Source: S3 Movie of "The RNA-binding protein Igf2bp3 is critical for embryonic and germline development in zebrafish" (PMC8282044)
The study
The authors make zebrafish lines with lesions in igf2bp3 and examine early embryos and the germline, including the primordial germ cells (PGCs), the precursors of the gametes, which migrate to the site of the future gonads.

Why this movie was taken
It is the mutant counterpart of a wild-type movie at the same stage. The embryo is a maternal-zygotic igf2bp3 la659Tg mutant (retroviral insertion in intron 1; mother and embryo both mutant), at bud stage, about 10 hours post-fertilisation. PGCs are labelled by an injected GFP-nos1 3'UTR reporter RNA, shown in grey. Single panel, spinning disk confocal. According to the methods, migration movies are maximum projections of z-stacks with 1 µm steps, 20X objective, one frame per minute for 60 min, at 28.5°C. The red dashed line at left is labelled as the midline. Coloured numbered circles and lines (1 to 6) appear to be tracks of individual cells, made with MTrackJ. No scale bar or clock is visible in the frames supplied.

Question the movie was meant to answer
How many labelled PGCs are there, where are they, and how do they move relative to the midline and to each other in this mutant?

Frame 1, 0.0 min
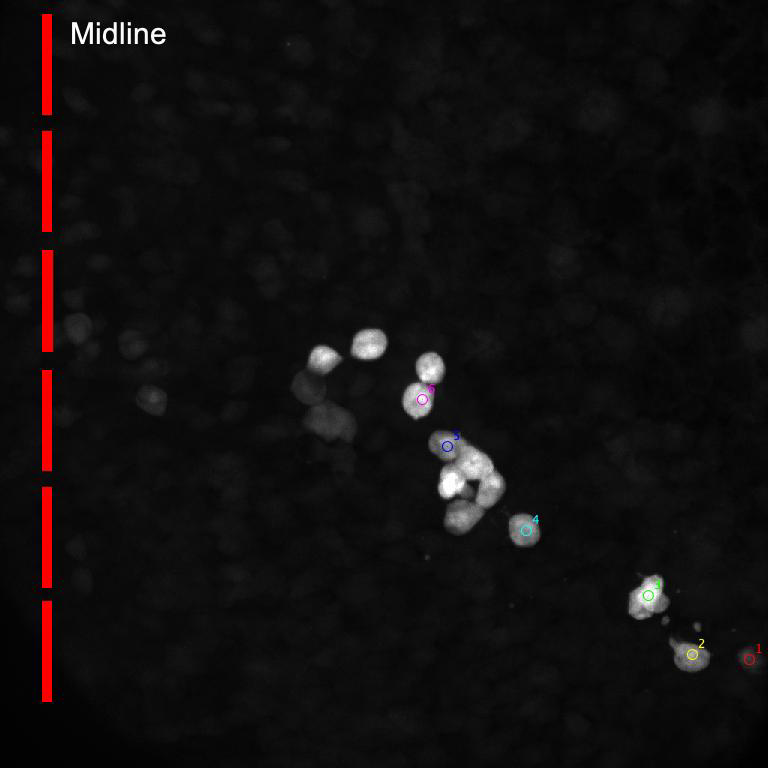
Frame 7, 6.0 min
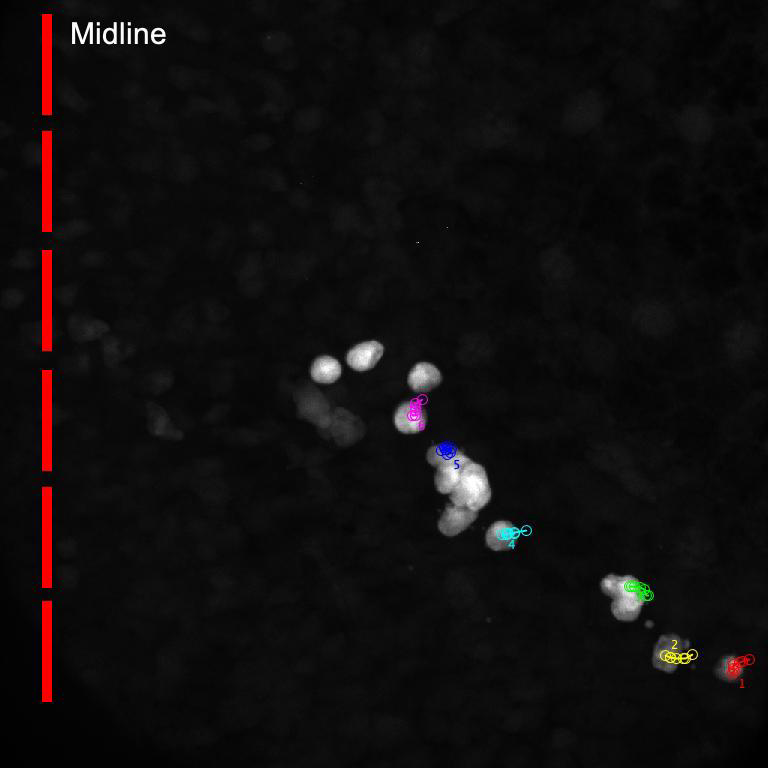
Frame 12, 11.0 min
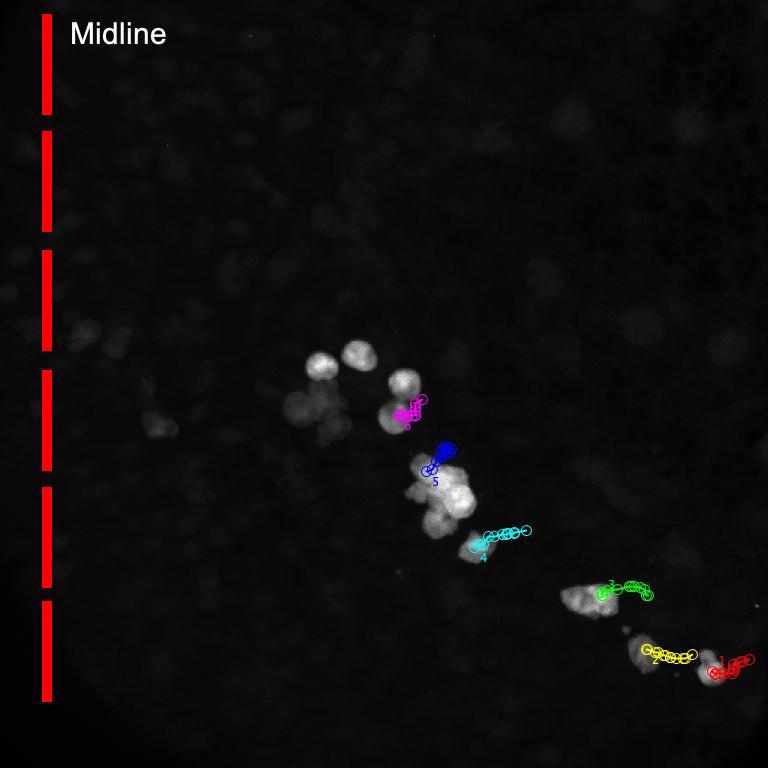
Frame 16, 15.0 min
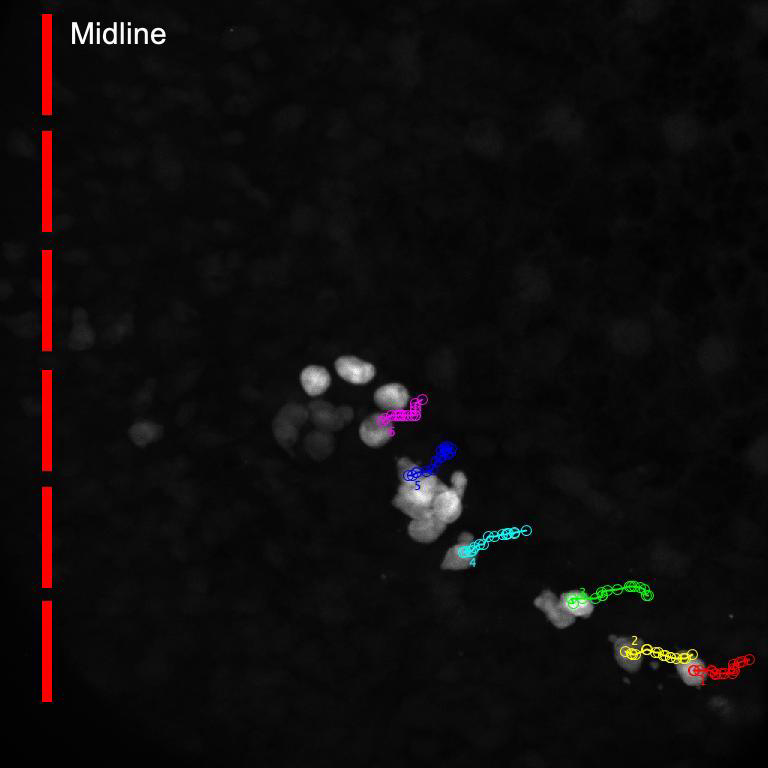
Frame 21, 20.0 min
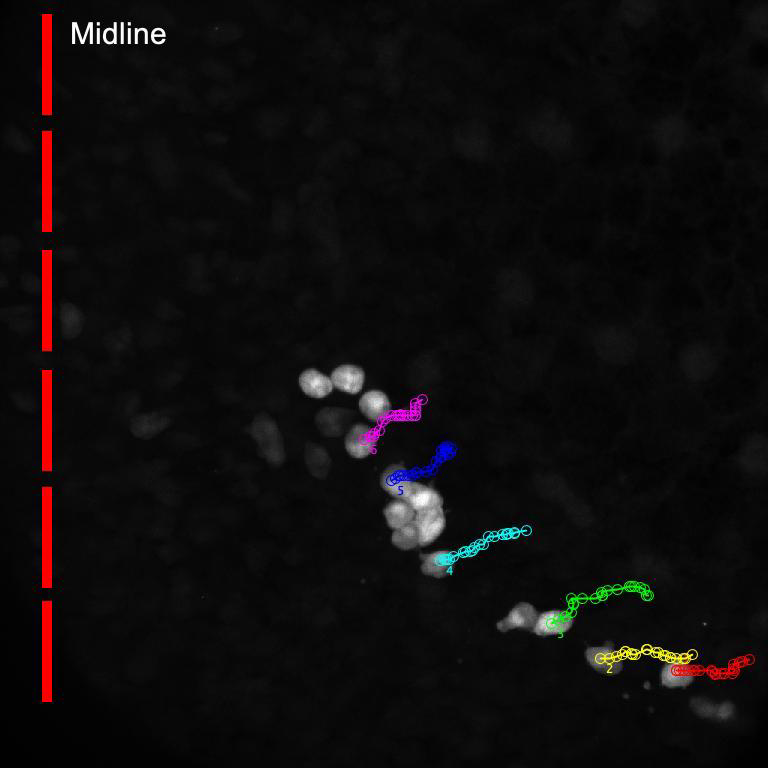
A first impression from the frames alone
The first-arriving medial PGCs hold nearly still for an hour while tissue and later PGCs move past them. Seen: the pair's centre shifts only about one and a half to two cell diameters toward the midline in 59 min, with a modest shift along it. By the earlier notes, tissue beside them streams several times further. Cell 6 starts lateral to both and ends about two diameters ahead. The pair also touch, pivot and part, so they look alive and motile. Established: PGCs reaching Cxcl12a-rich intermediate targets can stop and cluster. Inference: these cells may keep station against convergence because they have reached a target, are anchored to a substrate, or lie in a slower layer. The notes treat the lag as an early event, but the net result over the hour is the strongest mismatch with tissue flow in the movie. Identities are uncertain after the pivot, so the group centre is the safer measure.

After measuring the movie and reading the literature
Inner germ cells lag behind projected tissue flow
In one fish embryo lacking the Igf2bp3 protein, two inner germ cells moved sideways far less in an hour than the tissue seen around them, and inner germ cells in one normal embryo did the same; whether they resist the tissue or simply lie in a slower layer is untested.

The deciding test could not be run. Whether the inner germ cells resist their surroundings or lie in a slower layer needs somatic cells tracked at the same depth, and these movies are maximum projections.

What is seen is a lag. Of four germ cells tracked for 59 minutes, the two bright inner ones moved 33 and 70 pixels toward the midline, their neighbour 133 and cell 6 182. Projected tissue beside them moves about 3 pixels per minute, slowing later. Carried passively, the inner two would have ended 129 and 108 pixels further on, about three cell diameters. The neighbour fell 33 short and cell 6 finished 35 ahead. So 2 of 4 cells lag strongly.

Two parts of the first description fail. Dimmer labelled cells of unknown identity lie nearer the midline and also stay roughly put. And the pair moved 58-69 pixels along the axis. Tissue at the drawn midline also moves, so distances to that line are unreliable, though a rigid drift would not alter cell-to-tissue differences.

One wild-type embryo shows the same in 2 of 2 medial units: the cluster's front edge advanced 82 pixels against 145 expected, and an anterior pair went opposite to tissue along the axis. The flow there is weakly correlated and interpolated across the cluster. Mutant S8 is suggestive but its cells merge; mutant S7 shows no clear lag. The lag is clear in 1 of 4 other movies, and that one is wild type, so it is not a good candidate for a mutant defect.

The ordinary account is favoured, at about even odds: germ cells that reach the zone beside the axis slow and gather. No chemokine or target is imaged, so the cause is inference. A slower layer remains nearly as good. Dim cells that lag, and a faint neighbour that moved less than predicted, support it; kymographs without an obvious slow population count against it weakly.

In the text passages, Fig 5 and S6 Fig, the paper reports clusters, tracks and ectopic cells, not this comparison. Fig 4, Fig 6, Fig 7 and S7 Fig were not opened. The nearest paper opened describes motile germ cells slowing and clustering at the gonad a day later. What might be new is only the comparison with tissue flow at bud stage; the intermediate-target paper it cites was not opened and may already cover it. Tracking same-depth somatic nuclei in wild-type z-stacks would settle the matter.

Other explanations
Slower layer, about 35%, may act together with the best: the pair lies in a layer converging more slowly than the cells that dominate the projection. For: dim GFP cells at several positions lag; the faint neighbour moved less than the flow map predicts. Against: kymographs show no obvious slow faint population beside the pair (read by eye). Depth untested.
Active movement against the flow without a target, about 10%: wild-type anterior pair goes opposite to tissue along the axis; mutant pair moves further along the axis than tissue. Does not say why.
Adhesion to each other or a substrate, about 4%: the cells touch and recontact; no attachment is visible.
Whole-embryo drift or roll as the full account, about 1%: a rigid drift moves neighbours alike. Roll that differs with depth belongs to the layer rival.
Mutant-specific defect: disfavoured by one wild-type embryo only.

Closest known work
Nearest opened: PMC4837475 (passages). PGCs that reach the gonad region stay motile, slow from about 2 to 0.6 µm/min and form compact clusters. Same: motile cells held at a site. Differs: 24-34 hpf, not bud stage, no convergence flow subtracted. Left as new: only the comparison with projected tissue flow at bud stage. It cites Weidinger 2002, attraction towards an intermediate target, the closest lead by title; not opened, and it could remove that remainder.
PMC8260996 (review, passages): Cxcl12a guidance and continued motility after arrival; no comparison with tissue flow in the passages.
PMC8282044 (source, passages): clusters and tracks.
PMC3694954 and PMC10110502: seen in search results only, not opened.

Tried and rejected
Replacement of the pair by other cells: unlikely. Rigid drift as full account: rejected. Mutant specificity: disfavoured by one wild-type embryo. Convergence proportional to midline distance: would slow medial cells, but they are also slower than the measured local flow. First wild-type flow run hit its 2.5 px/min limit and was repeated with a wider range. S7 counts against generality: flow 2-3.5 px/min left and most PGCs move left at a similar rate. S8 left open: the inner cell goes 427 to about 424 in x where nearby flow is about +1 px/min or less, but objects merge. Not run: same-depth somatic tracking (needs z-stacks), Cxcl12a manipulation, flow in S4.

